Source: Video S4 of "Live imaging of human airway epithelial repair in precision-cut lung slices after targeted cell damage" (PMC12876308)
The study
The authors cut thin living slices (300–400 µm) from tumour-free parts of human lungs removed in tumour surgery, use a femtosecond laser to destroy about ten neighbouring airway epithelial cells, and film how the tissue responds.

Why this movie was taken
It is the control, an airway in which no laser injury was made, for comparison with injured airways filmed the same way. Hoechst (red) labels nuclei; Calcein-AM (green) labels live cells; overlap looks yellow. Connective tissue in these slices is also strongly autofluorescent. No specific immune-cell marker was used. It is a single panel of two-photon images at 37 °C and 5 % CO2, each a maximum projection of a z-stack; the caption gives ±25 µm around the "ablation site", although this airway was not ablated. It covers 8 h, with a clock in the frames; the interval is not stated for this movie (10–60 min in the study). It opens with a title card. Scale bar 50 µm.

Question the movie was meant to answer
What do the cells in and around an airway do over 8 h when no injury is made?

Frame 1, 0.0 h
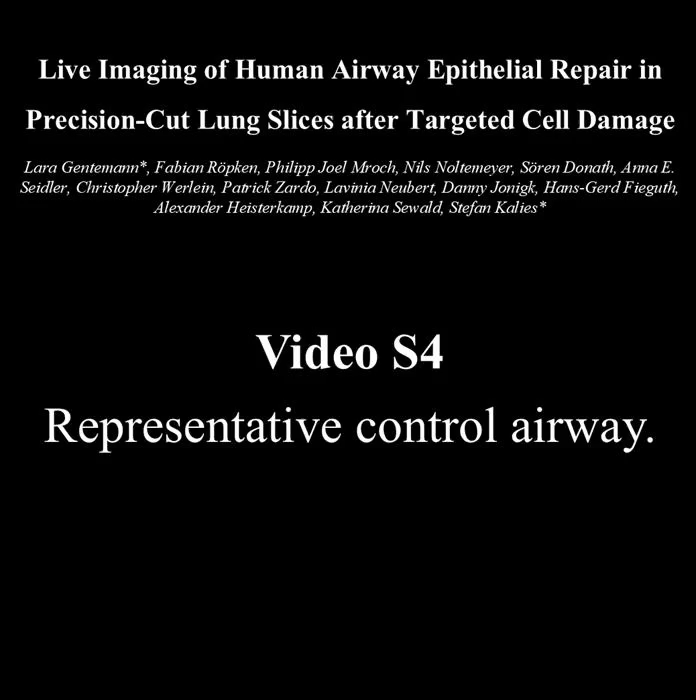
The system is a human airway kept alive in a slice of lung. Its lining is a pseudostratified epithelium: ciliated and secretory cells face the lumen and move mucus, while basal cells sit on the basement membrane as a progenitor reserve. Tight and adherens junctions join these cells into a barrier. Beneath them lie collagen and elastin, fibroblasts, smooth muscle, vessels and resident immune cells such as macrophages. A slice has no blood flow, so any immune cell that moves must already be in the tissue.

In other airway models, epithelial cells next to a wound flatten and migrate to cover it, well before division replaces those lost. This control asks how much movement, shape change and death occur without that trigger, although slicing itself has already wounded the cut faces. Hoechst will report nuclear positions; Calcein-AM will report cells with active esterases and intact membranes. Autofluorescent matrix may add signal that does not come from living cells, and without an immune marker, a wandering cell's identity can only be inferred.

This frame is the title card, naming a "representative control airway", so it shows no tissue yet. The airway's starting viability and integrity remain to be judged from the first image.

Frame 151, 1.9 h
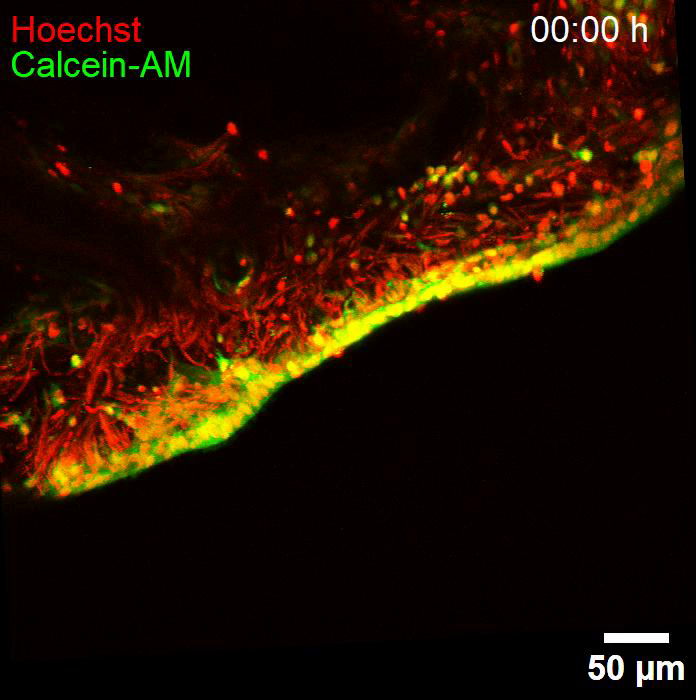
The airway begins with a living, continuous lining: the clock reads 00:00 h, so this is the baseline rather than 1.9 h of change. Epithelial cells hold Calcein throughout the closely packed layer bordering the empty lumen, so their esterases work and their membranes are intact. No gap is visible. The layer is one to a few nuclei deep along the middle and much broader toward one end, probably where the slice cuts a fold obliquely.

A few Hoechst-dominated cells sit on the luminal face, perhaps dying cells being shed, which can occur without a laser wound. Beneath the epithelium, the curly fibres in the Hoechst channel are probably autofluorescent elastin and collagen. Among them, many nuclei show little Calcein, through death or poor dye loading, while scattered and clustered rounded cells retain it. Toward the end opposite the broad one, one bright cell sends a fine process, up to about 20 µm long, alongside the lining. Its shape suggests a resident macrophage or dendritic cell, and others may be leukocytes too, but without a marker only behaviour can support that.

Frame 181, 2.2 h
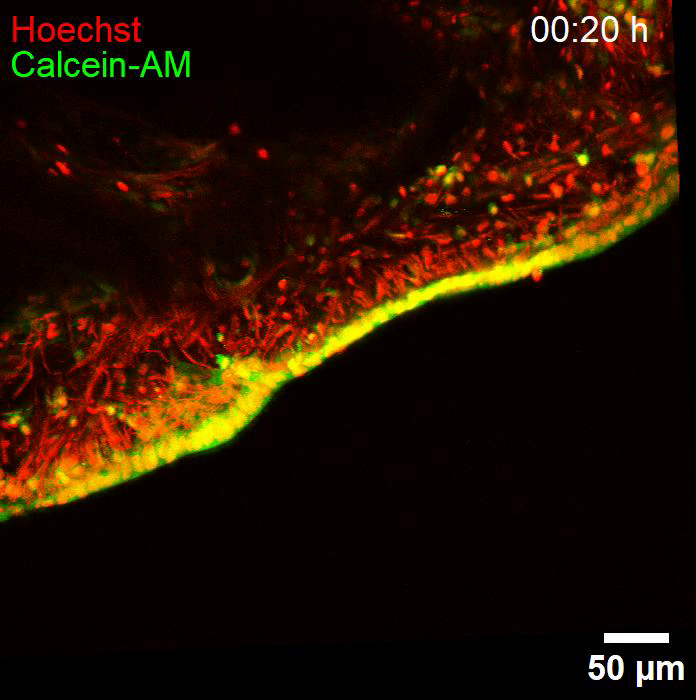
The airway lining stays alive and continuous over its first 20 minutes: Calcein remains strong along the sheet and no gap opens. Its epithelial nuclei now form a more regular row, as expected of columnar cells cut side-on, and the lining reaches about 40 µm farther at its broad end. That extension appears within a single 10-minute step and brings a complete row of nuclei with it. Epithelial migration would be unlikely to do this so fast, so the slice has probably relaxed or shifted in depth, bringing more of an existing sheet into the imaged volume.

Beneath the epithelium, most nuclei and elastic-like fibres keep their arrangement. Beneath the broad end, a bright, rounded Calcein-positive cell holds its place at 10 minutes but is almost gone at 20. Toward the opposite end, the process-bearing cell keeps its fine extension at 10 minutes and shows only a compact body at 20. It may have retracted the process, and the first cell may have moved, but the same depth shift could hide both, and the Calcein-positive cluster also looks sparser. Neither migration nor death is established. The Hoechst-dominated cell on the luminal face remains attached.

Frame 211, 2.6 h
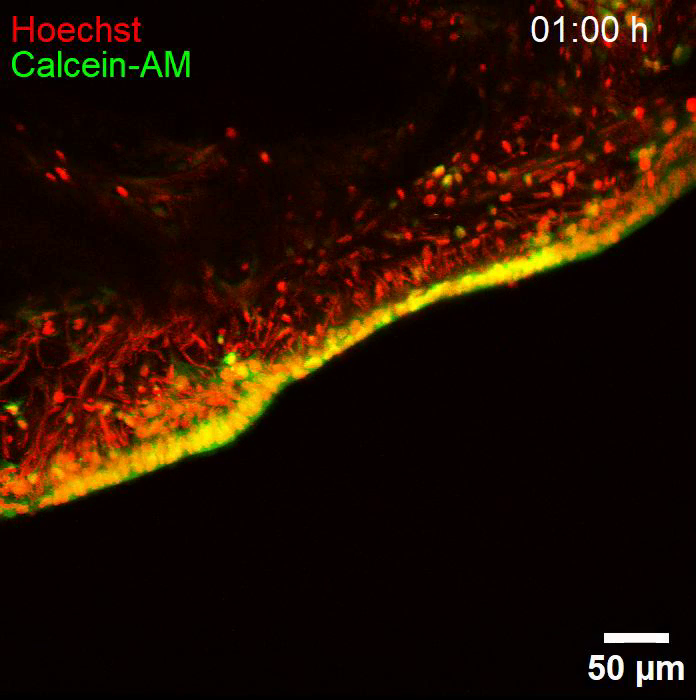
Between 20 minutes and 1 h, the uninjured lining holds its barrier layout: the Calcein-loaded sheet stays continuous and its nuclei neither spread nor converge. Calcein weakens relative to Hoechst in parts of the sheet, probably through dye loss, bleaching or a new depth. Deep to the lining's bend, rounded nuclei now separate more clearly from the fibres, which also fits a small depth change.

Toward the end opposite the broad one, the bright Calcein-positive cell that earlier bore a process stays put through 30 minutes, then is gone at 1 h, while neighbouring nuclei remain. No Hoechst-positive nucleus is left at its site, so absence from the imaged volume fits better than death in place. Whether the cell moved or the slice changed depth cannot be told across a 30-minute gap.

The Hoechst-dominated luminal cell also disappears from its attachment site; a smaller remnant lies about 15–20 µm along the surface. It may have been shed or displaced, and the epithelium stays closed there. The lining's apparent extension noted earlier may partly reflect field realignment, since its far end was cut by the image edge.

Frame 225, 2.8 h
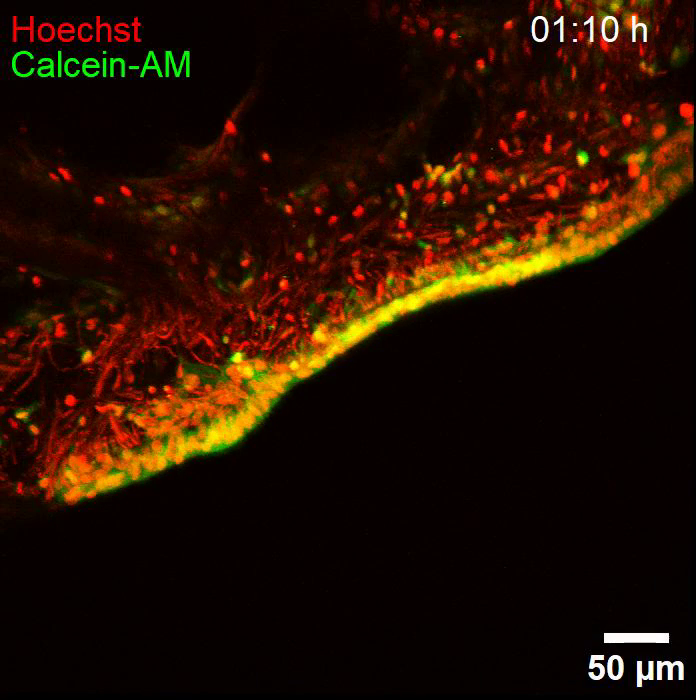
The airway lining remains alive and closed over these 10 minutes, while the slice has most likely shifted in depth again. The lining now ends about 45 µm short of where it was cut by the image edge, yet nearby nuclei and fibres move only about 5–10 µm. A whole row of living cells lost without debris would be implausible as death or retraction. This reversal favours a depth change over field realignment as the main cause of the earlier extension.

Deeper nuclei and fibres also come into view together. The epithelial nuclei separate more clearly, with Calcein in a luminal fringe that is probably the cells' apical cytoplasm.

Among the fibres, two bright Calcein-positive cells that had vanished are back: one beneath the broad end, and the formerly process-bearing cell toward the opposite end, within about 2 µm of its old place relative to its neighbours. The simplest reading is that both are resident cells that were hidden, not cells that left and came back. The small cluster looks more irregular and spread out, which the same shift could explain. One bright cell at the lining's bend keeps its place throughout.

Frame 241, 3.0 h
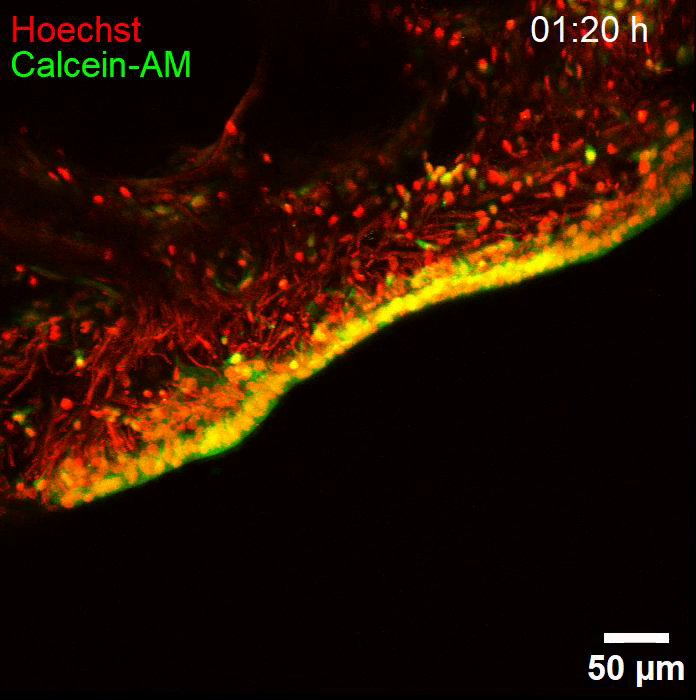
The uninjured airway stays quiet over these 10 minutes: the epithelium remains a closed, Calcein-retaining sheet, with no gap, no shedding and no cells advancing at its end beyond slight tissue drift. Its nuclei stay packed side by side, so nothing here resembles the flattening and spreading known from wounded airways.

The movement that does occur belongs mostly to the tissue as a whole. Toward one end of the lining, the bright rounded Calcein-positive cell shifts about 6 µm, but Hoechst-labelled neighbours shift similarly or slightly farther in the same direction. Cells near the opposite end move a few micrometres the other way, while the bend and the deepest nuclei barely move. The slice is probably relaxing, stretching slightly or tilting, carrying its cells along.

The irregular Calcein-positive cluster and the elongated cell beneath the lining also keep their shapes and surroundings. If they are leukocytes, they are not visibly crawling now, which favours depth change for the cluster's earlier altered appearance.

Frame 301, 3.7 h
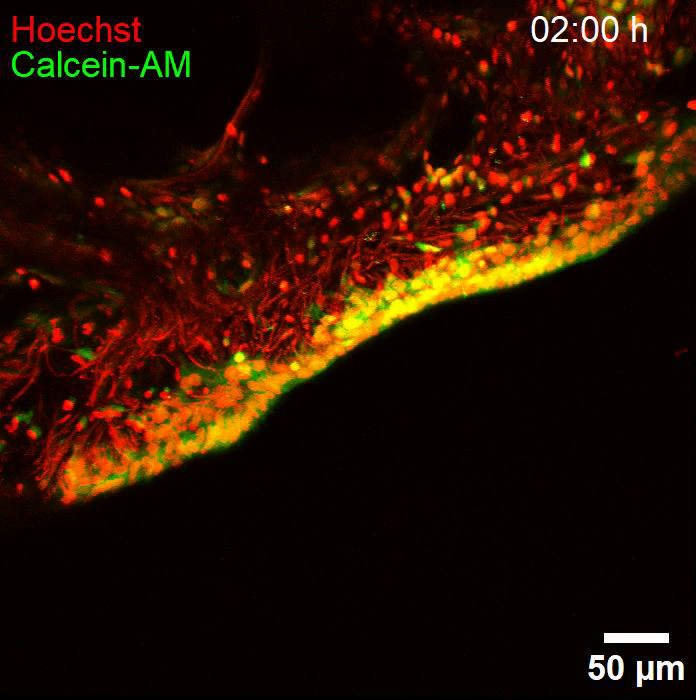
The airway lining stays alive and closed through 2 h, with no sign of a repair response. Along its middle stretch, the Calcein-rich layer narrows by 1 h 30 min, stays thin until 1 h 50 min, then becomes several cells deep within one 10-minute step. Division or crowding could hardly add so many rounded, loaded cells so fast, and the luminal contour barely moves. More probably, the slice has tilted or shifted in depth, exposing an oblique cut through the pseudostratified sheet, including deeper, possibly basal, cells. In the same step the broad end, which had reached the image edge at 1 h 40 min, shortens again and its luminal Calcein fringe weakens. Gain in the middle with loss at the end fits a tilt better than a general change in viability.

The elongated Calcein-positive cell beneath the middle fades and then reappears almost in place, so disappearance alone cannot show migration. The rounded cell at the bend also remains. Beneath the broad end, the compact bright cell becomes a dimmer, irregular patch by 1 h 50 min and stays so at 2 h, by shape change or a new depth.

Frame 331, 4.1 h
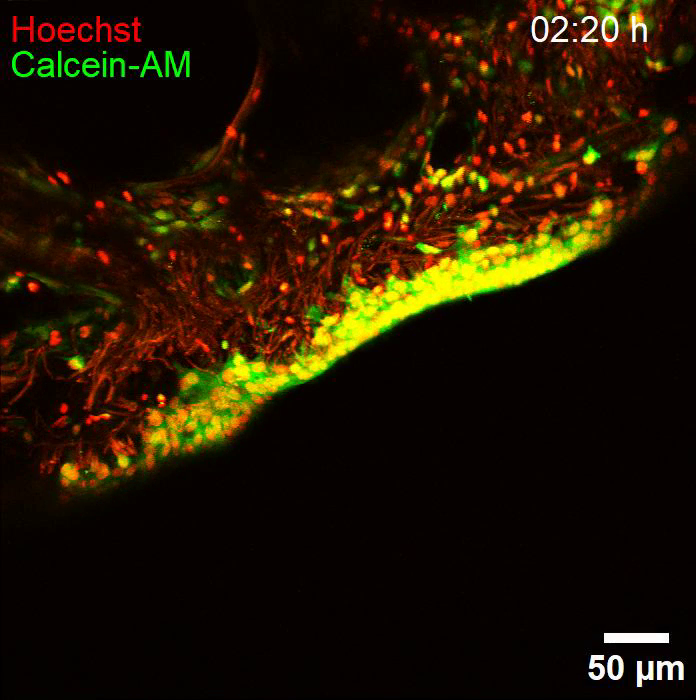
The airway cells keep their viability through 2 h 20 min, and the changes belong mostly to how the slice is imaged. By 2 h 10 min Calcein strengthens relative to Hoechst along the whole lining, including the luminal fringe that had weakened at the broad end, and in cells beneath it. The autofluorescent fibres and even the empty lumen brighten in the Calcein channel in the same step, while the fibres dim in the Hoechst channel. Fibres and lumen have no esterases, so this is most probably a change in detection, and it says nothing about cell health.

In the next 10 minutes both ends of the lining thin and fade, the broad end leaving a sparse row of rounded, Calcein-retaining cells, while the middle stays thick and bright. Losing both ends together with nearby fibres, without debris or visible Calcein loss in the cells that remain, suggests bowing or tilt rather than death or retraction.

Beneath the broad end, the irregular patch becomes compact and bright again, about 5 µm away, much as its neighbours drift. This is probably the same cell staying put, though it may have changed shape.

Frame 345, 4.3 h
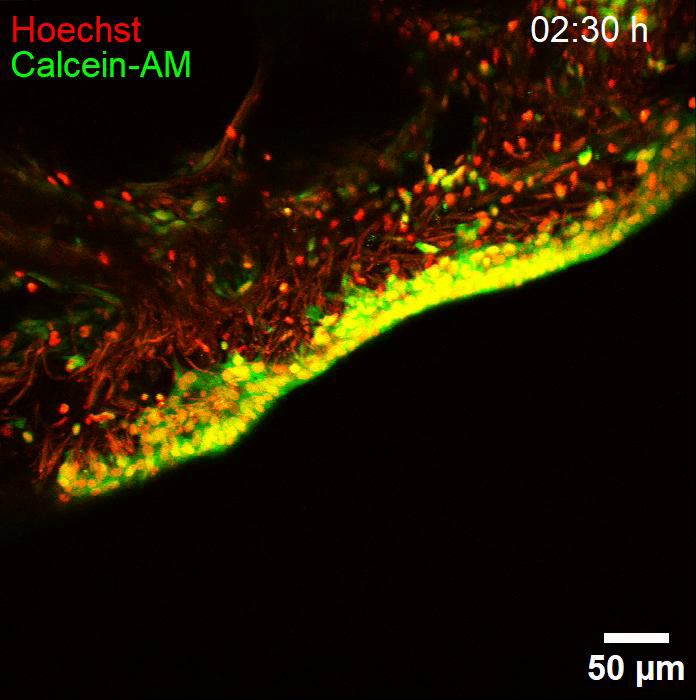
The lining proves intact at both ends: the cells that thinned from view at 2 h 20 min are back by 2 h 30 min. At the broad end, a packed row of Calcein-loaded cells and its luminal fringe again cover the sparse, rounded cells seen before. At the opposite end, the sheet again runs to the image edge, some 80 µm farther. Dead cells would not regain Calcein, and division or migration could not rebuild ordered rows in 10 minutes. This strongly supports depth change or tilt over loss, as does the fading of nuclei and matrix farther from the lumen while fibres beside the lining hardly move.

Beneath the broad end, the compact bright cell turns dim and irregular again, practically in place. Because its appearance switches as the imaged depth changes, active shape change is now less convincing. Two small Calcein-positive cells come back into view nearby, close to where they lay at 2 h 10 min, so they were hidden with the lining and are not arriving leukocytes.

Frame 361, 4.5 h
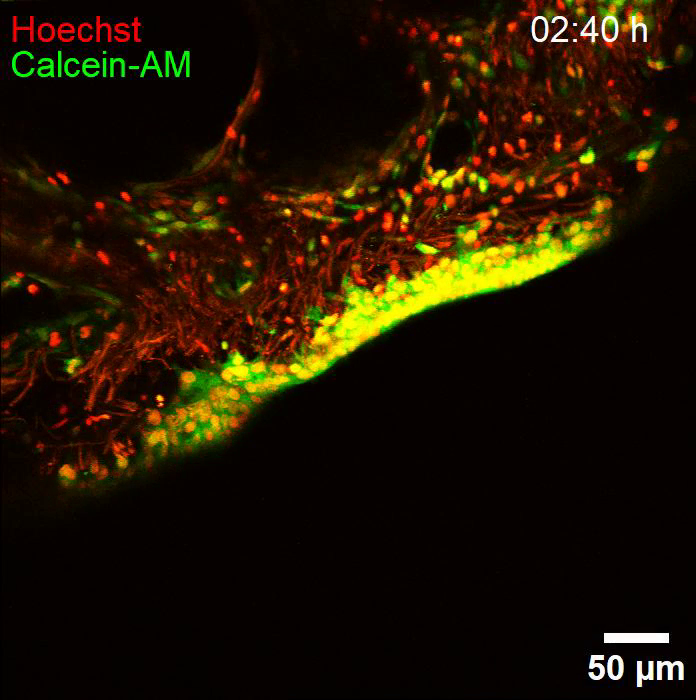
The airway lining is probably no less alive than 10 minutes ago; the slice has shifted in depth again, nearly restoring the view at 2 h 20 min. The broad end loses its packed row and luminal fringe, leaving sparse, rounded cells that still hold Calcein, and the opposite end stops about 65 µm short of the image edge. The middle stays thick, bright and closed.

As the ends withdraw, matrix fibres and nuclei farther from the lumen sharpen, along with slender Calcein-positive cells that border a round gap, probably a small vessel. This inverse pairing, now seen in both directions, fits alternating focal depth or tilt better than cell loss or retraction.

The two small Calcein-positive cells beneath the broad end are hidden again, as at 2 h 20 min, while the irregular cell near them stays put. The elongated cell beneath the middle and the Calcein-positive cluster by the gap also keep their places, so no migration is evident.

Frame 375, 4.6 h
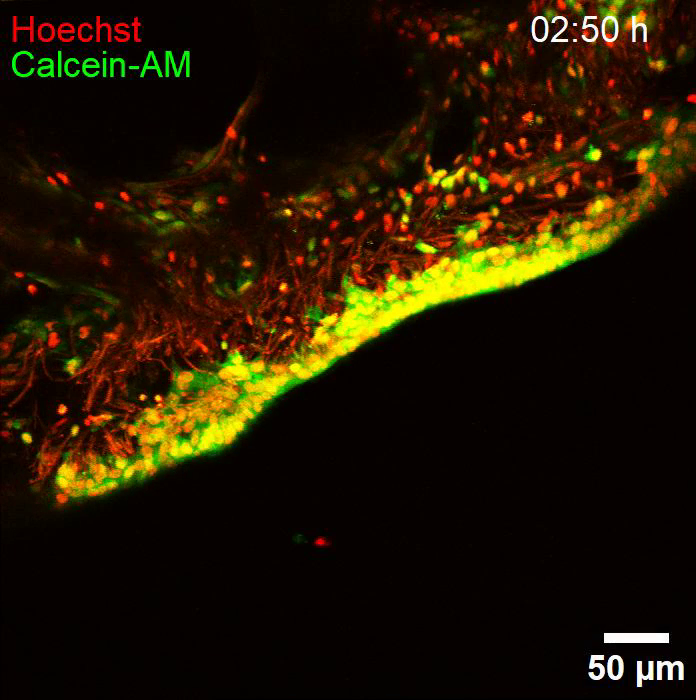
The airway's lining again proves intact: a packed row of Calcein-retaining cells returns at the broad end, and the opposite end reaches the image edge, some 75 µm farther. Matrix and nuclei farther from the lumen dim together, repeating the 2 h 30 min view and supporting reversible depth change or tilt over loss and regrowth.

Two small Calcein-positive cells also reappear beneath the broad end with the row, so they are probably resident there, while the irregular cell nearby stays put. Beneath the sheet, a second bright body returns about 12 µm from its neighbour, in the place where it lay at 2 h 30 min, so it too was hidden and has not crawled there.

In the lumen, a Hoechst-rich body with little Calcein appears about 100 µm from the closed lining. It may be a shed, dying cell or floating debris, and its smeared outline suggests drift during the scan. Its source is unseen, so it is weak evidence for epithelial shedding.

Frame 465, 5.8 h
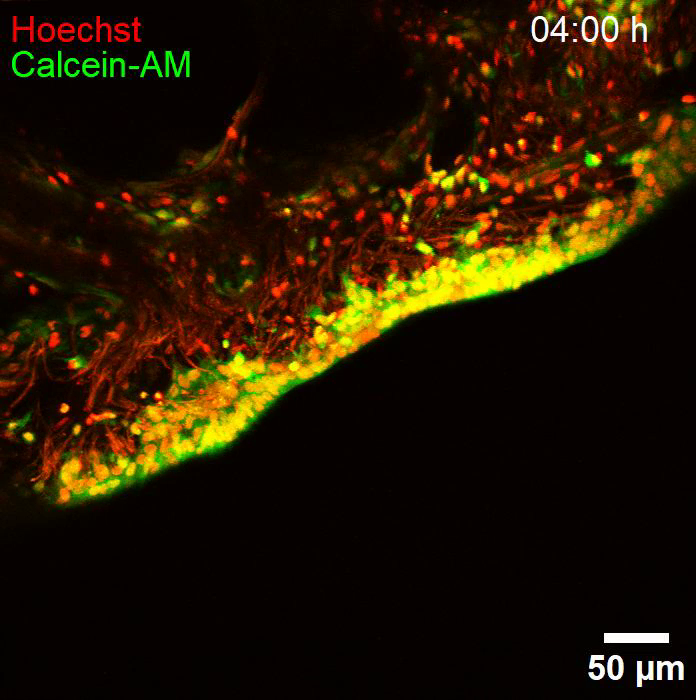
The uninjured airway lining stays closed from 2 h 50 min to 4 h and the slice lies more steadily, but its middle stretch begins to lose Calcein. Both ends keep their packed rows, without the earlier reversals, and the epithelial cells neither spread nor advance. Against the neighbouring lining, Calcein along the middle falls by roughly 15%, step by step, while Hoechst there hardly changes, and the broad end shows no lasting fall. Field-wide bleaching should not be so local. Dye export, reduced cell health or a local depth change could explain it; in a model of human bronchial epithelium MRP1, which can lower calcein retention, is strongly expressed (PMC7247561, PMC2033905). With no gap or shed cells, it is not evidence of death.

With the tissue steadier, most Calcein-positive cells beneath the lining prove stationary, including the cluster, the elongated cell and both bodies of the small pair. Toward the opposite end, the formerly process-bearing cell varies between rounded and irregular while shifting only a few micrometres to and fro; it may be a leukocyte probing in place. The luminal body is already gone by 3 h, as expected of something floating.

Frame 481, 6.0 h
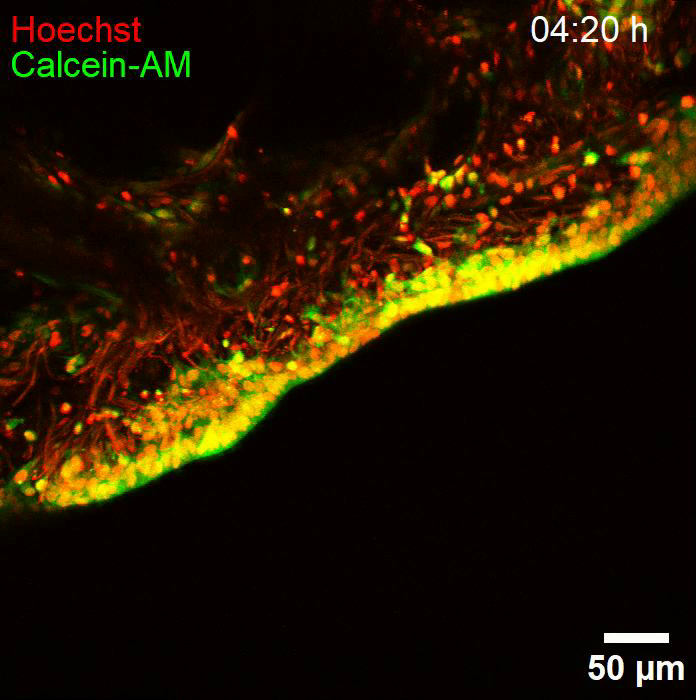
The uninjured lining stays closed, but the tissue has probably shifted in depth again, so the steadiness noted up to 4 h was temporary. By 4 h 20 min a faint row of Calcein-retaining cells carries the broad end about 40 µm back toward the image edge, while nearby fibres and rounded cells move only a few micrometres. Along the middle, the sheet thins on its matrix side as many loaded cells leave view, yet the luminal contour holds. Nuclei and matrix farther from the lumen also dim. Gain at one end and loss in the middle, without debris or a gap, fit a tilted section through an intact sheet better than migration or death.

The elongated cell beneath the middle stays put. Toward the opposite end, the cell that had become irregular is rounder and dimmer almost in place, which weakens the case for active shape change. One Calcein-positive cell leaves the edge of the cluster, but with this shift, migration cannot be claimed.

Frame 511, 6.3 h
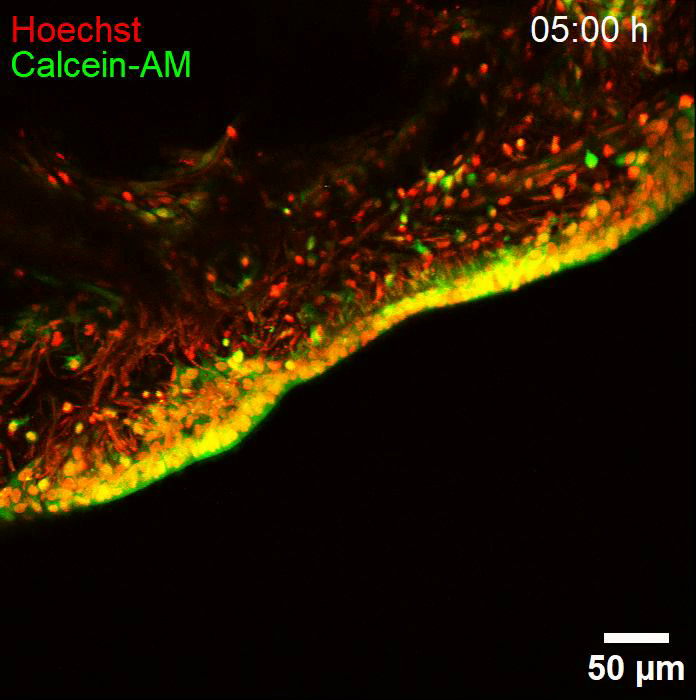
The uninjured epithelium stays closed through 5 h, and most of the change again looks like a shift in which part of the sheet is imaged. By 4 h 40 min the middle loses more Calcein-loaded cells on its matrix side, narrowing to a slim row of side-by-side nuclei. Short fibres and elongated Hoechst-labelled nuclei occupy their place. The luminal contour holds and no debris appears, so a less oblique section through columnar cells explains this better than death. Meanwhile, the broad end, which had filled its last 30 µm only faintly, now reaches the image edge with bright living cells. The row left in the middle keeps dimming, to about 70% of the Calcein in the neighbouring lining, and now also loses a little Hoechst, as if part of it is sinking out of the imaged volume.

Under the middle, the elongated Calcein-positive cell dims, then returns partly at the same spot, while the cluster keeps its place. Near the opposite end, a rounded cell becomes larger, pear-shaped and more Calcein-dominated without travelling. It may be a leukocyte changing shape, but a new depth could give the same look. No directed migration toward the lining is evident.

